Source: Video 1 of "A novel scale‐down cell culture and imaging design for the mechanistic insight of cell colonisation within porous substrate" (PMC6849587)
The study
The authors grow human dermal fibroblasts (neonatal foreskin) on thin nickel TEM specimen grids (10–30 µm thick, pores of 100–600 µm), used as simple models of the open pores in 3D scaffolds. The grids are suspended in small 3D-printed culture chambers inside six-well plates, so cells can be imaged from underneath with ordinary microscopes.

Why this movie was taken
It is one of two time-lapse videos of live cells on the free-standing grids; this one is captioned as having 400 µm pores (the other, 600 µm). The cells are unlabelled and untreated; the paper's time-lapses were taken on an inverted phase-contrast microscope, so there are no colour markers. Single panel: the black bars are the nickel struts and the square windows are the open pores, with no surface beneath them for cells to attach to. No clock or scale bar is visible in the frames supplied; the frame interval and the culture day at the start are not stated.

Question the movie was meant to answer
How do fibroblasts, singly and together, behave in and around the open pores of a suspended substrate over time?

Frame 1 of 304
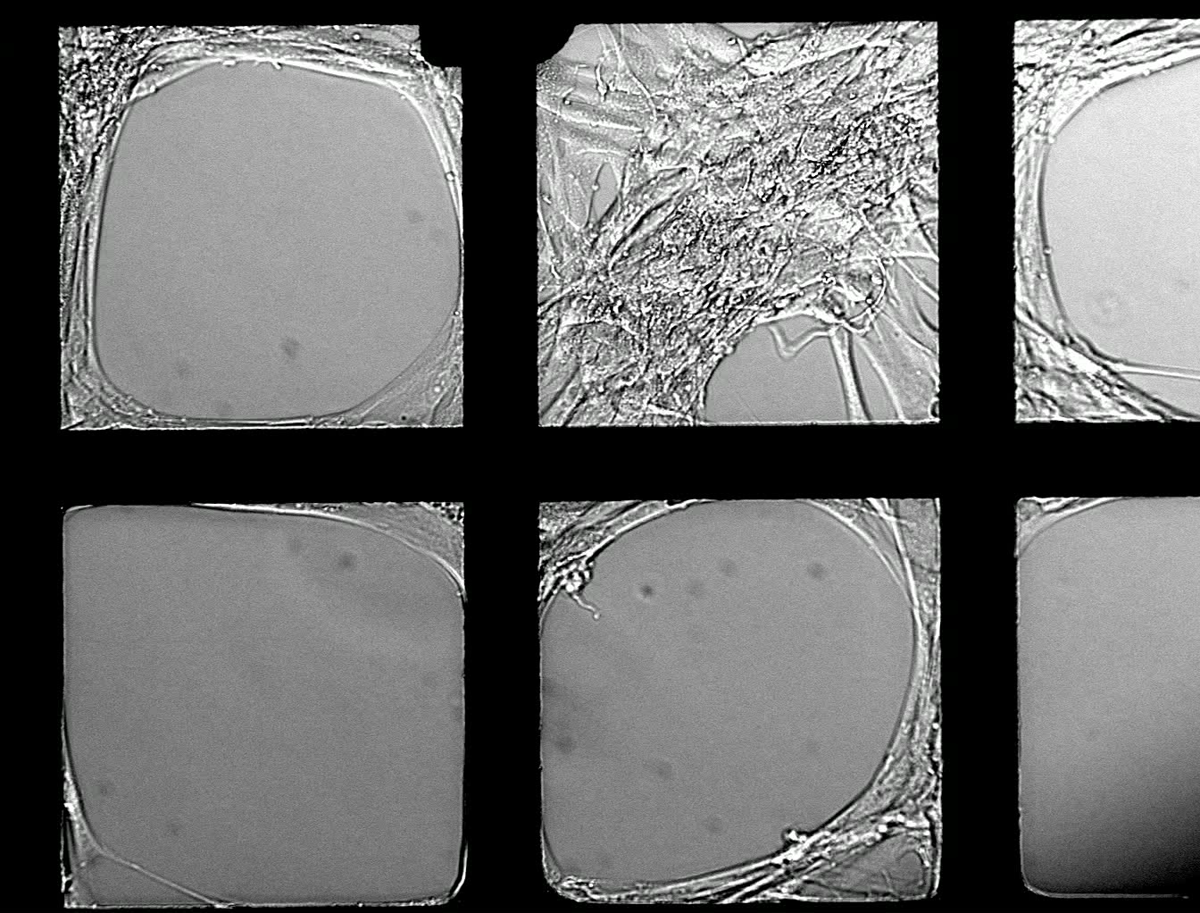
Human dermal fibroblasts are colonising a suspended nickel mesh, where only the struts give them something to grip. Fibroblasts normally hold a surface through integrin adhesions, pull on it with actomyosin and lay down collagen and fibronectin. Over an open pore they must instead span between struts, or use neighbouring cells and their matrix as the substrate. The movie asks how single cells and groups manage this.

The culture is already well established, but its pores are at very different stages. In the upper middle pore, a dense, probably multilayered mass of cells and perhaps matrix spans most of the opening. The remaining gap, beside one strut, is crossed by a thin, taut process anchoring the mass to the metal. In neighbouring pores, fibroblasts line the struts and cut across corners, where two walls lie close enough to bridge. Their free edges form smooth inward-curving arcs, as expected of a contractile sheet or cable pulled between anchor points; in bone-cell cultures filling pores, tissue is also laid down preferentially on concave surfaces, as if by stretched cells acting as taut chords (PMC3350529). The lower left pore is nearly bare, with a few slender cells strung across its lower left corner and a thin sheet in its upper right one. Rounded bodies cling to the lining of the lower middle pore; they could be dividing, loosely attached or dying cells, which a still cannot separate.

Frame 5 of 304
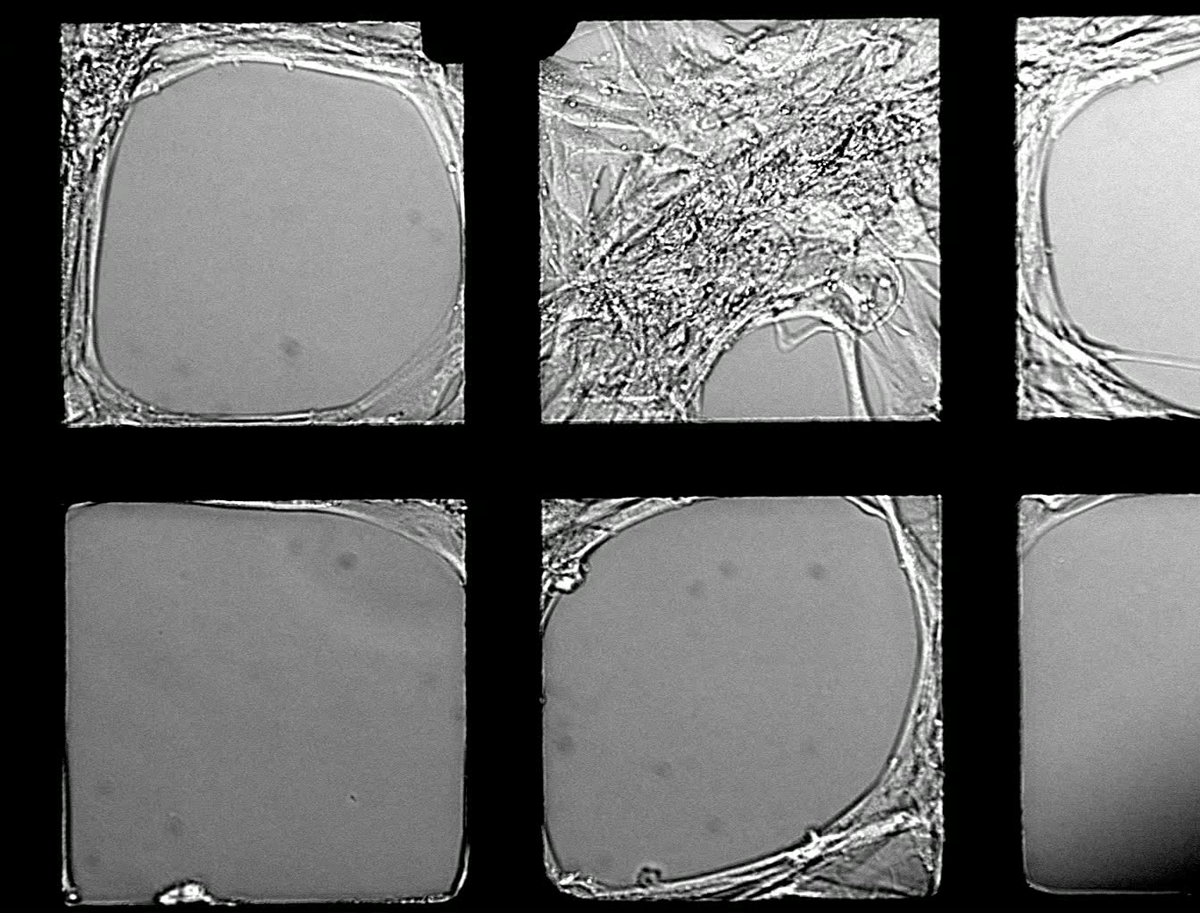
The fibroblasts are losing bridges over the open pores: a suspended cell has only its end attachments to resist its own actomyosin pull. In the lower left pore, the corner-spanning cell draws into a compact body near one wall with a straight, taut process to the other. Between the last two frames the bridge disappears and a bright, rounded clump appears near its anchor on the bottom strut. Most likely the side-wall adhesions gave way and the cell recoiled to the remaining anchor, though the release itself was not caught.

In the lower middle pore, the arc across the upper right corner snaps back toward the corner within one frame interval, widening the opening, which also suggests a lost anchorage. Rounded cells on this lining extend short fingers into the void and withdraw them, probably because they find nothing to grip. That favours living cells, although blebbing, dying cells can look similar. The dense mass in the upper middle pore, anchored along several walls, keeps its gap almost unchanged.

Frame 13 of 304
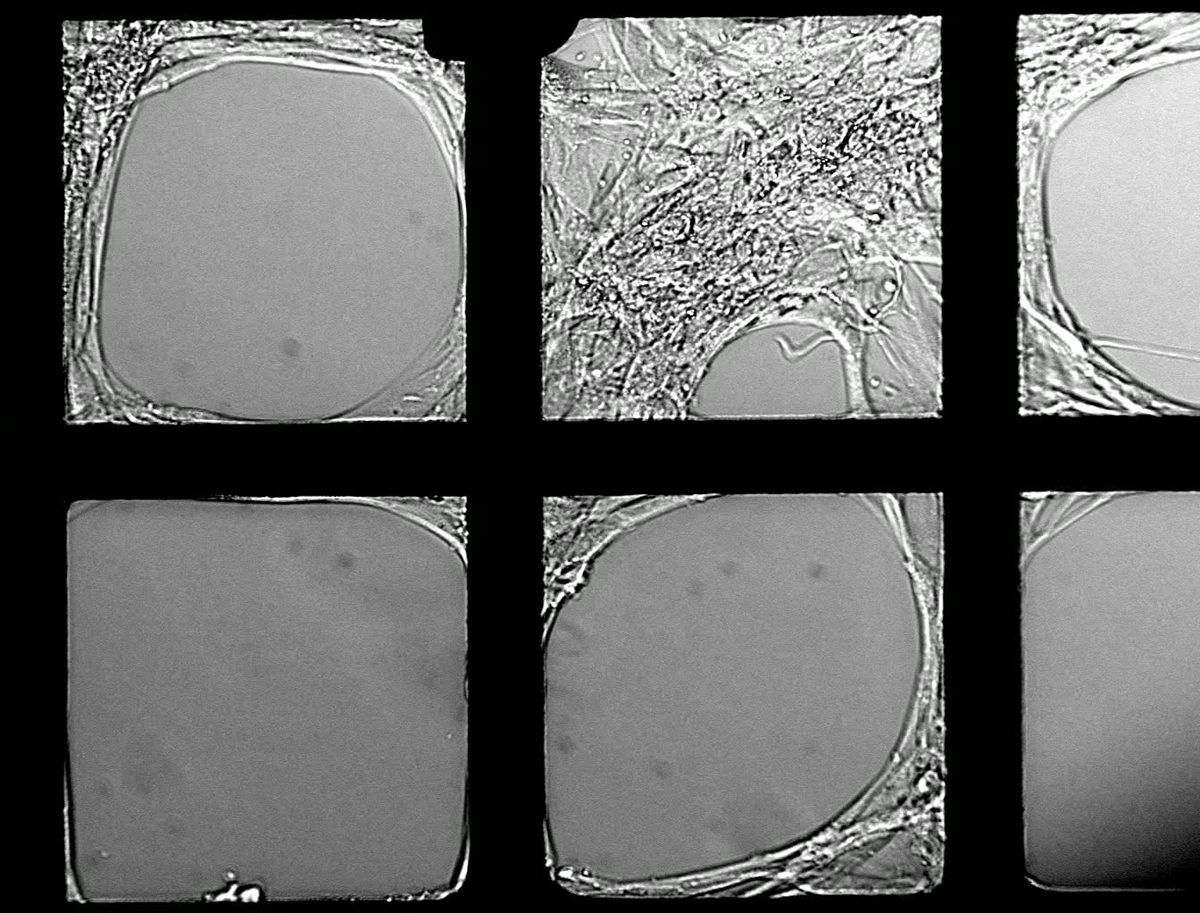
The fibroblasts stop losing bridges and consolidate along the surfaces that hold them. In the lower left pore, the clump from the recoiled cell survives: it shifts along the bottom strut in an early step, pauses, then edges further while changing its outline. That suggests living cells feeling along the metal, although passive rolling could explain part of the shift.

The rounded bodies along the lower lining of the middle pore disappear, leaving a smooth, taut edge. They probably spread into the neighbouring cells, which carry the edge tension together, but detachment cannot be excluded. Beside the right wall, fine strands fan across the corner after the earlier snap-back, consistent with cells re-anchoring over a shorter span.

The dense mass keeps its gap nearly constant, and its process to the strut thickens slightly. A slender process that looped along the rim now has a free, wavy end: once it loses its far contact, it can no longer bear tension.

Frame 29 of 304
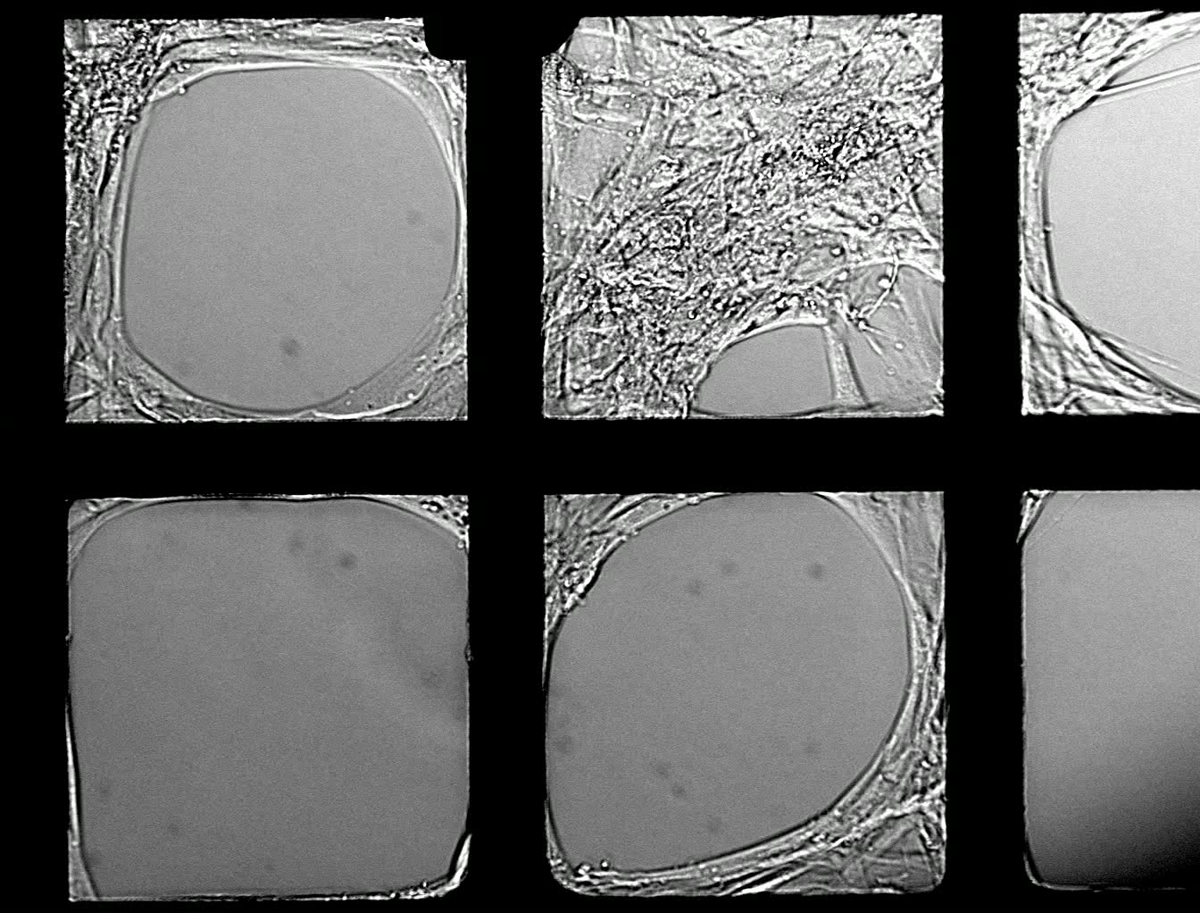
The fibroblasts are now closing pores by building inward from tissue that already has support, while isolated bridges still fail. In the upper left pore the lining creeps inward from the left wall and rounds the lower corners, and in the lower middle pore cells fill the upper right corner behind a smooth arc. Each new layer probably grips its neighbours and their matrix, with contractile tension holding the edge concave.

The dense mass narrows its gap slightly as its process to the strut broadens into a strap. The wavy free process beside it shortens and vanishes, most likely pulled back into the mass.

By contrast, the strands across the upper left corner of the lower right pore collapse abruptly against the wall, as if an anchor let go, leaving only fine threads that fade later; bridge loss had therefore only paused. In the lower left pore the clump on the bottom strut sinks over several frames into a low lens, then into a film lying along the metal. The cell that recoiled has most likely respread on the strut that held it, so losing a bridge need not kill or detach the cell.

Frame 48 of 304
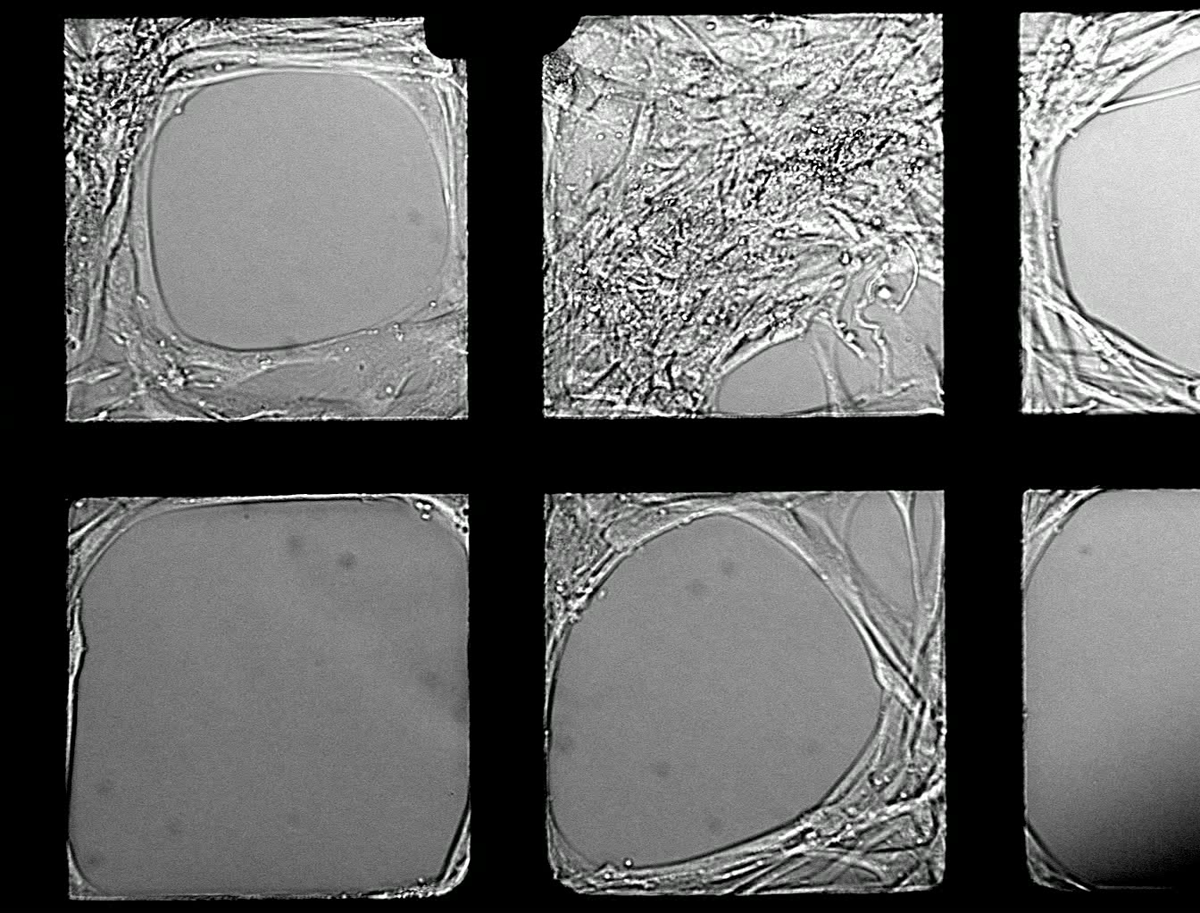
The fibroblasts now speed up closure by adding suspended tissue to edges that already have support. In the upper left pore, a thin sheet lifts the free edge well away from the bottom strut while the left lining also thickens inward; migration and spreading over neighbouring cells probably drive this more than division. In the lower middle pore, crossing strands pull the right edge into a blunt point, suggesting that contractile cells share the load, with thin or open windows left behind them.

The lower right pore regains an arc across the upper left corner where strands had collapsed, so a failed bridge can be rebuilt. In the lower left pore another single-cell bridge fails: the slender cell spanning the lower left corner lets go of the bottom strut and, within one frame interval, becomes a bright body partway up the left wall. It then stretches out along the metal over about ten frames, with no pair forming. Recoil from a lost anchor followed by respreading fits better than mitotic rounding.

The dense mass narrows its gap further. Kinked, slack processes appear on the far side of its strap, over a thin film; they carry little tension, and are probably distinct from the wavy process that had hung into the open gap.

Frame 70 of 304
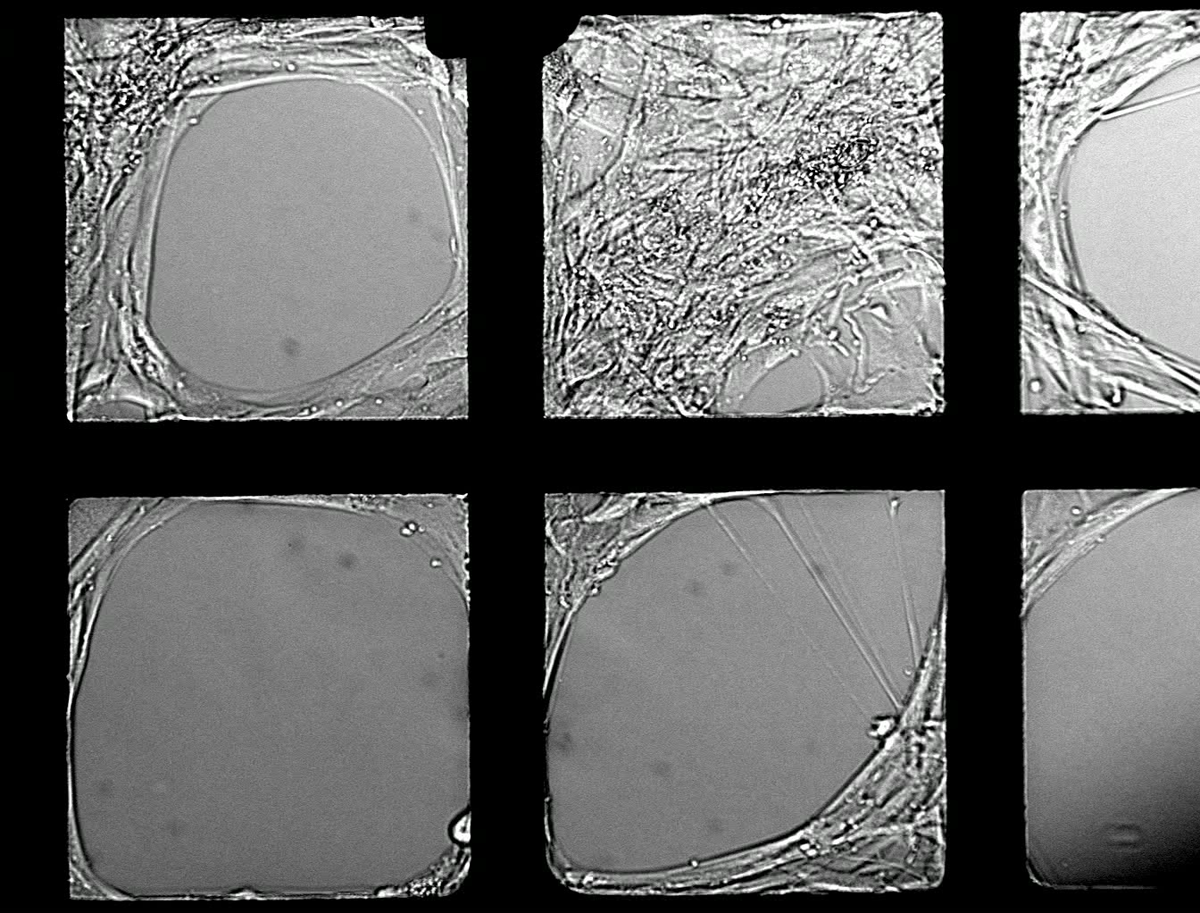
A suspended fibroblast now appears to divide on its bridge in the lower middle pore. Its spindle-shaped body swells, rounds up brightly, then becomes a close pair, a sequence that fits mitosis, although no chromosomes are visible and the latest irregular outline could include blebbing. Straight threads still tie it to the top strut, probably retraction fibres left at old adhesions as it rounded. Meanwhile the thick corner bridge thins to a few threads and its tissue draws back along the right wall, so losing spread, load-bearing cells probably weakened the bridge.

The sheet in the upper left pore also gives way: its lower edge drops abruptly toward the bottom strut after a thin window opened beneath it. The faster closure I described there was therefore partly reversible.

Corners hold better. Fibroblasts thicken the arcs in the upper corners of the lower left pore and the upper left corner of the lower right pore, while the dense mass steadily shrinks its gap, supported by tissue on several sides.

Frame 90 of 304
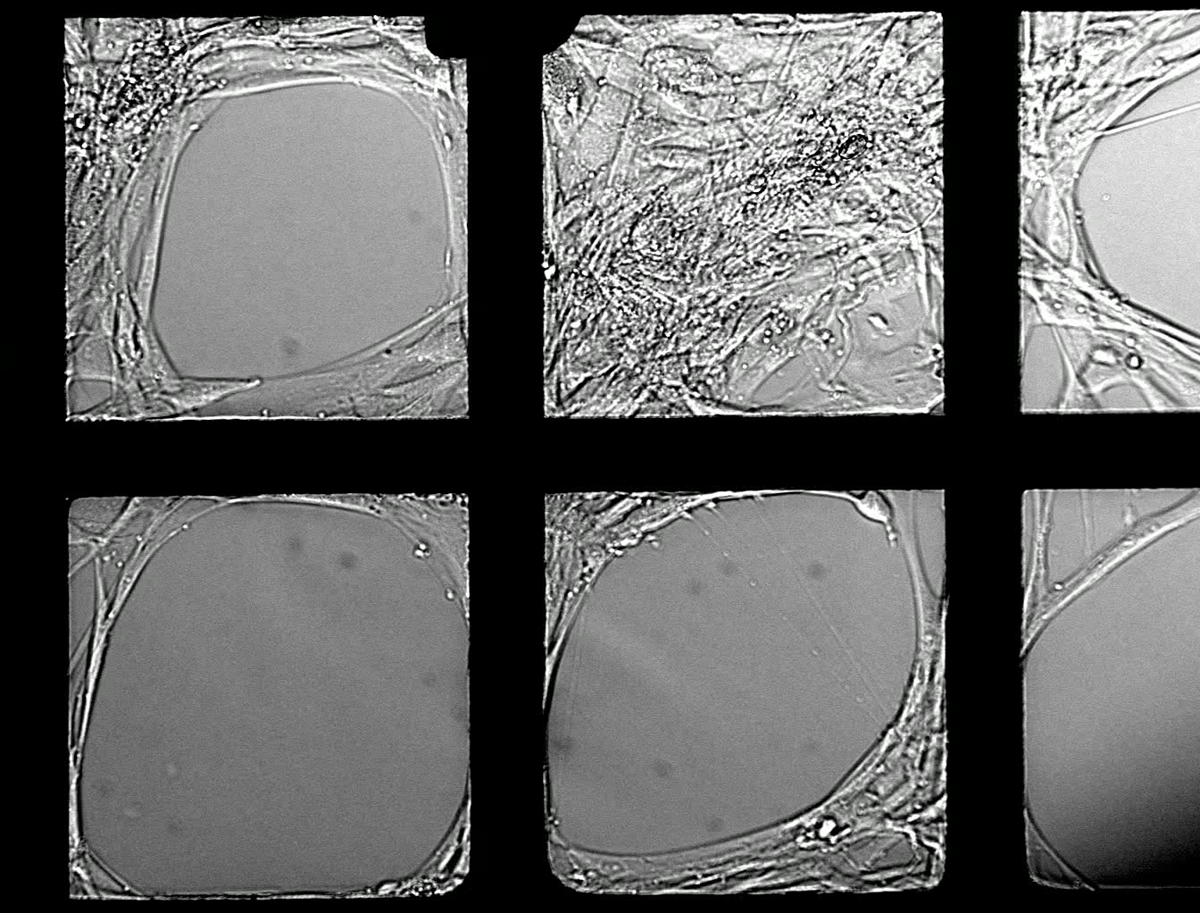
The fibroblasts are now pulling their free edges off the walls into taut suspended cords that advance across the corners. In the lower middle pore, the bright pair from the presumed division merges into the right lining early on, so the cells probably respread; death or detachment is less likely but not excluded. Their old threads persist as thin, beaded strands, fitting retraction fibres. Late in the interval, a bright-bodied cell at the upper right corner joins an edge that lifts quickly off the right wall, leaving a window behind it and rebuilding the lost bridge.

Similar windows open behind cords in the upper right, lower right and lower left pores, suggesting that contraction gathers existing cells into cables as well as adding tissue. On the lower left pore's right wall, a rounded cell turns lobed and then flattens along the metal within a few frames, as respreading daughters would, though two cells are not clearly resolved. An arc later crosses that corner, perhaps built partly by that cell or its daughters.

The dense mass nearly closes its gap; a thin film may cover what remains.

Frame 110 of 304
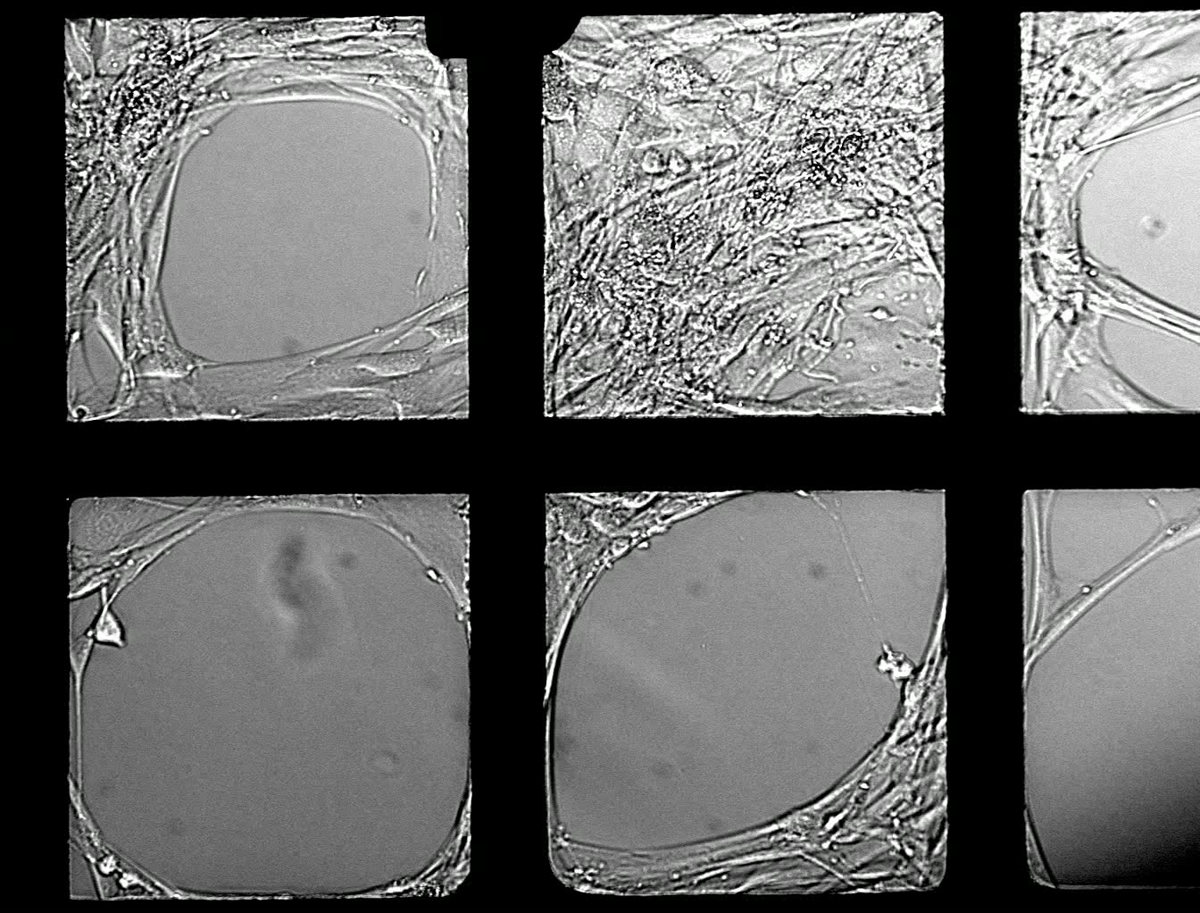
Several fibroblasts now appear to divide, and the outcome seems to depend on how many neighbours share the load. In the lower middle pore, the bright cell at the upper right corner rounds into a ball, becomes a pair, then turns irregular as it respreads. The bridge it belonged to then fails quickly, leaving that corner bare and the clump on the right lining, tied to the top strut by a thin thread. This repeats the earlier sequence and strengthens the idea that mitotic rounding, by giving up adhesions, weakens a thin bridge.

Rounding followed by pairing in the upper left pore's lower sheet, within the dense mass, on the lower middle pore's left wall and in the lower left pore's bottom left corner breaks none of these tissues. The upper left opening keeps shrinking as its top, right and bottom edges advance.

In the lower left pore, a spindle-shaped cell peels off the left wall into a long diagonal strand toward the bottom strut, then within one frame interval becomes a compact body near its upper anchor. Its lower attachment probably failed under its own contraction.

